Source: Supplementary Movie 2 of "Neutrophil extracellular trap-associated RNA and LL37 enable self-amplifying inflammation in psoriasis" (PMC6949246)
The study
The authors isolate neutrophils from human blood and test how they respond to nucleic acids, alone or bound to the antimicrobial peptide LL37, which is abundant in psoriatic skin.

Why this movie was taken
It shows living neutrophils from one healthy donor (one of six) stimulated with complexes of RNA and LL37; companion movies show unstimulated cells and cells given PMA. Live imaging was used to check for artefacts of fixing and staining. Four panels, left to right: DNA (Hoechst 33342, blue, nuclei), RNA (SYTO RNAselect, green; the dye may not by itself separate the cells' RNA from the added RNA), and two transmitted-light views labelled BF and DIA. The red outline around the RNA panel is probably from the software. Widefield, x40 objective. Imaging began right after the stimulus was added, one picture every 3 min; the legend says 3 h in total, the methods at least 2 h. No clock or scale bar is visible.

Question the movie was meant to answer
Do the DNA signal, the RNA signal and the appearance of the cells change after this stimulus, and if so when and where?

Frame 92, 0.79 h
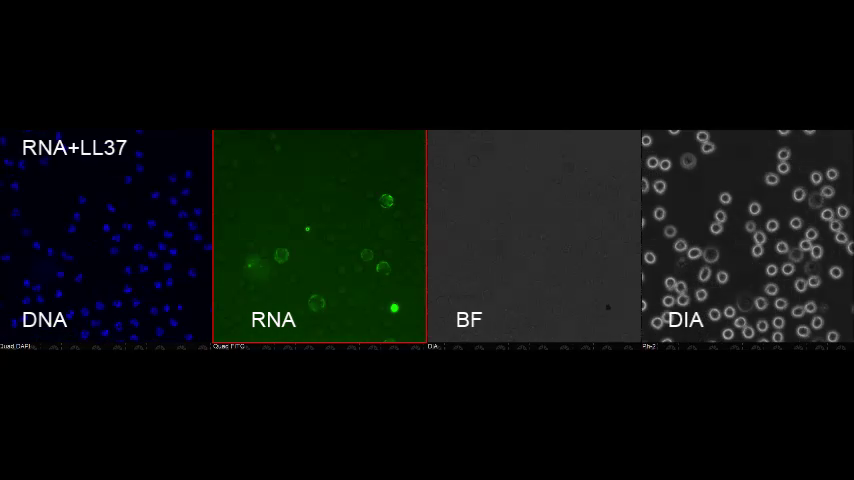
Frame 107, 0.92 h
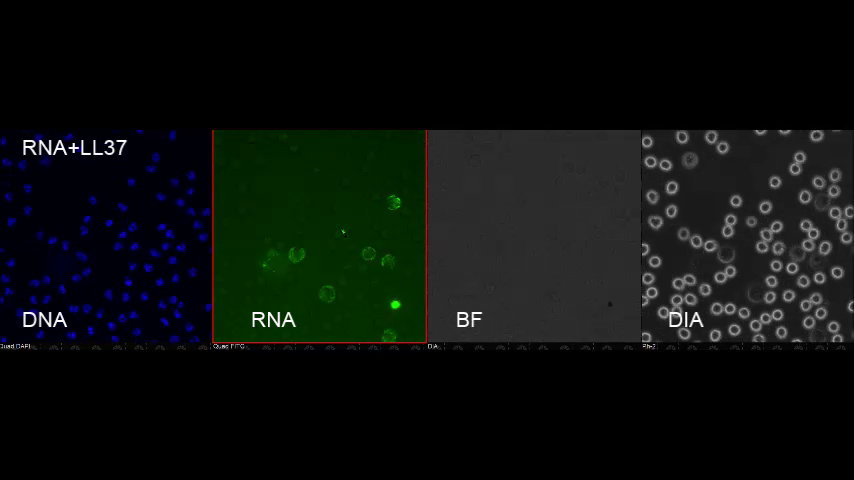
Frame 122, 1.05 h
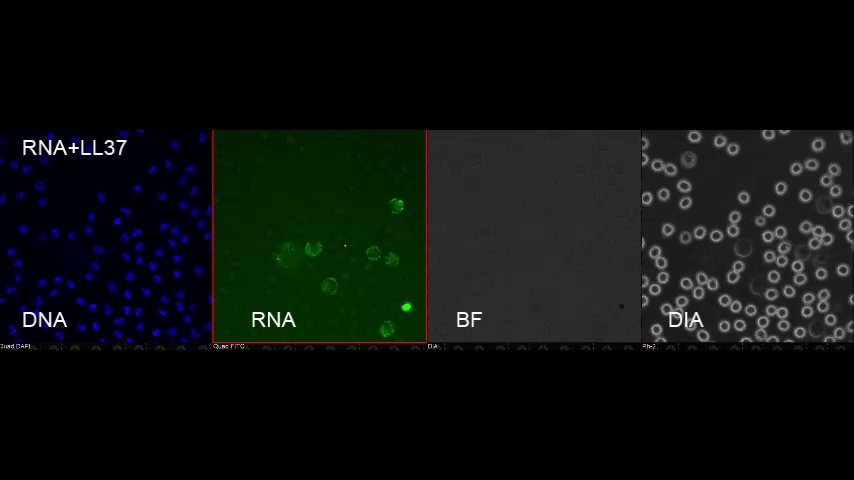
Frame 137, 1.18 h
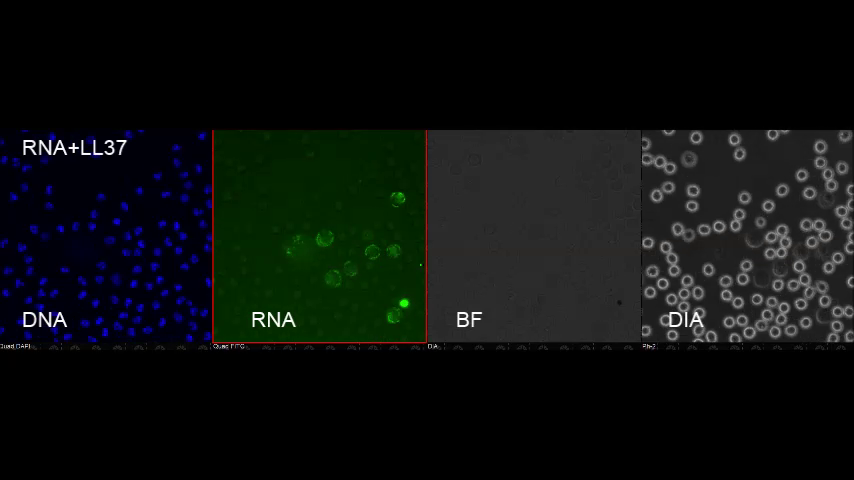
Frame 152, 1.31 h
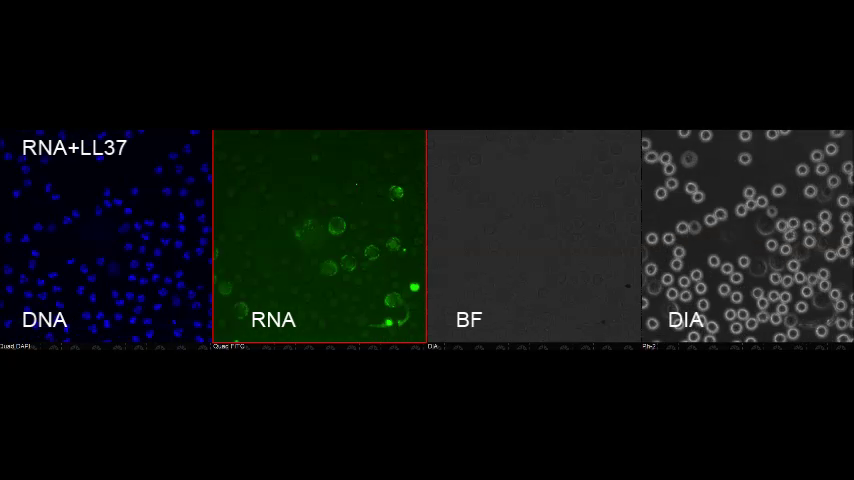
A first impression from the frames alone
Cell shell fails well before the chromatin loosens. Seen: a bright-rimmed cell becomes an enlarged pale shell with a patchy RNA-dye rim within one interval while its nucleus stays compact. The Hoechst signal widens only about half an hour later on the label clock, then fills most of a still-widening shell. A second ghost shows the same order. Known: in PMA NETosis, chromatin swells before the plasma membrane ruptures. Inference: RNA-LL37 may damage the membrane first, so that ions, calcium or granule proteases then decondense chromatin inside a dead shell. This would be a NET-like end reached by a different route. Early swelling without rupture is the main alternative.

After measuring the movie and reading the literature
Neutrophils turn pale before their DNA spreads
In one donor's neutrophils given RNA bound to LL37, all 33 tracked cells that lost their bright outline still had compact DNA when they turned pale, and the 6 seen to spread their DNA did so four to seven pictures later; cells given PMA mostly show the same order, and whether the cell membrane fails first was not tested.

What is untested comes first. No movie here has an impermeant dye, a membrane marker, LL37 alone or an inhibitor, so membrane failure and its cause cannot be judged. The RNA dye enters live cells and also stains added RNA.

The observed order is real. Neutrophils given RNA-LL37 lose their bright phase outline and become RNA-stained while the nucleus is still a small bright body. In the named central cell, one picture shows a bright, unstained cell and the next a pale shell with a patchy rim; its DNA spreads five pictures later. All six hand-traced ghosts were pale before any strong spread; three then spread strongly, one slightly, two not while traced. Of 33 tracked onsets, 33 were not wide in the first pale picture. Six spread, at 4-7 pictures; 27 were not seen to spread, and two tracks reverted or were mislinked. Across the field, 0 of 893 bright-ringed detections were wide (7 with a looser cut).

Three limits apply. The central nucleus rounds and enlarges a little within about a picture of paling. The patchy rim matches or exceeds the centre only early (pictures 4-11); later pale cells stain more centrally. And 'half an hour' depends on the clock: the file has 24 pictures, and at the Methods' 3 min the lag is 12-21 min. Fig. 3e, f fits that better than 3 h (inference).

The paper's own PMA movie is the main evidence against a different route. There, 0 of 706 bright-ringed detections were wide, and 13 of 15 tracked cells were not wide when first pale; two were unresolved. Unstimulated cells can stay pale for about 10 pictures without dye or spread. One static RNA-LL37 cell was pale long before it gained RNA dye. So paling does not prove a broken membrane.

Some facts favour the finding's reading. Most RNA-LL37 pale cells drift with neighbours, so firm spreading on glass does not explain them; moving PMA pale cells drift too. Spread within one picture of paling occurred in 0 of 33 RNA-LL37 and 3 of 15 PMA onsets, but the lags overlap and each is one donor.

The nearest paper opened, PMC6138659, already describes flattening with a lobed nucleus before chromatin swelling. What remains new is the order and lag for RNA-LL37 in one donor, with an early patchy RNA rim. The source paper counts NETs from RNA dye and, in the passages and figures seen, does not report the order. I rate it a new case of a known kind.

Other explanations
1. RNA-LL37 permeabilises the membrane first and chromatin loosens in a dead shell (the finding's reading): about 27%. Needs an impermeant dye: untested. For: paling and RNA staining fall within one interval in 1 of 1 hand-traced cell whose onset is fully seen (B); pale compact cells have more RNA signal than bright ones (rim 24-44 against 5-12); LL37 acts on membranes (PMC9464622, PMC5128859 abstracts). Against: SYTO RNAselect enters live cells and stains added RNA; one static cell was pale from picture 4 but gained its RNA rim only around picture 16, so paling and staining can be far apart; the order is not special to RNA-LL37.

2. Benign adhesion and flattening as the whole explanation: about 7%. Fits unstimulated pale cells, the static cell, and PMA P1 and P2, which do not move. Against: drift of most RNA-LL37 ghosts and later loss of Hoechst signal. Drift does not separate the stimuli, because PMA pale cells beside moving neighbours also move (4.2 against 5.0 px, cosine 0.96, only 19 detections).

3. Focus, display or compression artefact: about 3%. Neighbours stay bright in the same picture and intact nuclei keep sigma 2.4-2.6. But blue is stored in coarse blocks, so rounding is poorly timed, and the final fading could be focus.

4. Same route, slower with RNA-LL37 (compatible with the best explanation). Spread at lag 0-1: 0 of 33 RNA-LL37, 3 of 15 PMA; pale compact:wide 311:80 against 70:85. But PMA lags of 3, 4 and 5 overlap with RNA-LL37, most tracks are censored, and it is one donor. No formal test was made.

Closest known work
NEAREST OPENED: PMC6138659. Live PMA, LPS and ionophore NETosis. Same: cells flatten with a lobed nucleus before chromatin expands. Differs: membrane rupture follows chromatin filling the cell; no RNA-LL37. Left as new: the order and its 4-7 picture lag for RNA-LL37 (6 cells, one donor), and the early patchy RNA-dye rim.

PMC10418979 (opened): PMA and A23187. Flattening, then nuclear swelling, then release; fixed time points.

PMC11239898 (opened by passages): same group; naRNA drives NETs; passages seen do not time membrane against chromatin.

PMC12918999 (opened by passages): LL37 compacts DNA and NETs; no such order in the passages seen.

PMC7132277 (tried, not available): content not checked. PMC7502743 (search only): title says actin disassembly is early in NETosis.

PMC6817590, PMC11984736 (abstracts only): calcium, PAD4 and calpain decondensation; gasdermin pores with decondensation. Plausible basis for rival 1, not shown for RNA-LL37.

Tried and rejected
Whole-panel registration was defeated by burnt-in labels; cells were hand-traced, then auto-tracked with local flow. A first field-wide fit gave no output; a check replaced it. Shell diameter by threshold was too noisy to show steady widening except in B. DIA ring radius from traced centres was contaminated by neighbouring halos. RNA-DIA registration failed. Traced positions of D and E at picture 5 missed the cells, so their onsets are not used. Tracking of the unstimulated movie crashed: no lag or drift for it. Searches found no membrane-first timing for RNA-LL37. The idea that drift sets RNA-LL37 apart from PMA was dropped, because moving PMA pale cells also drift.

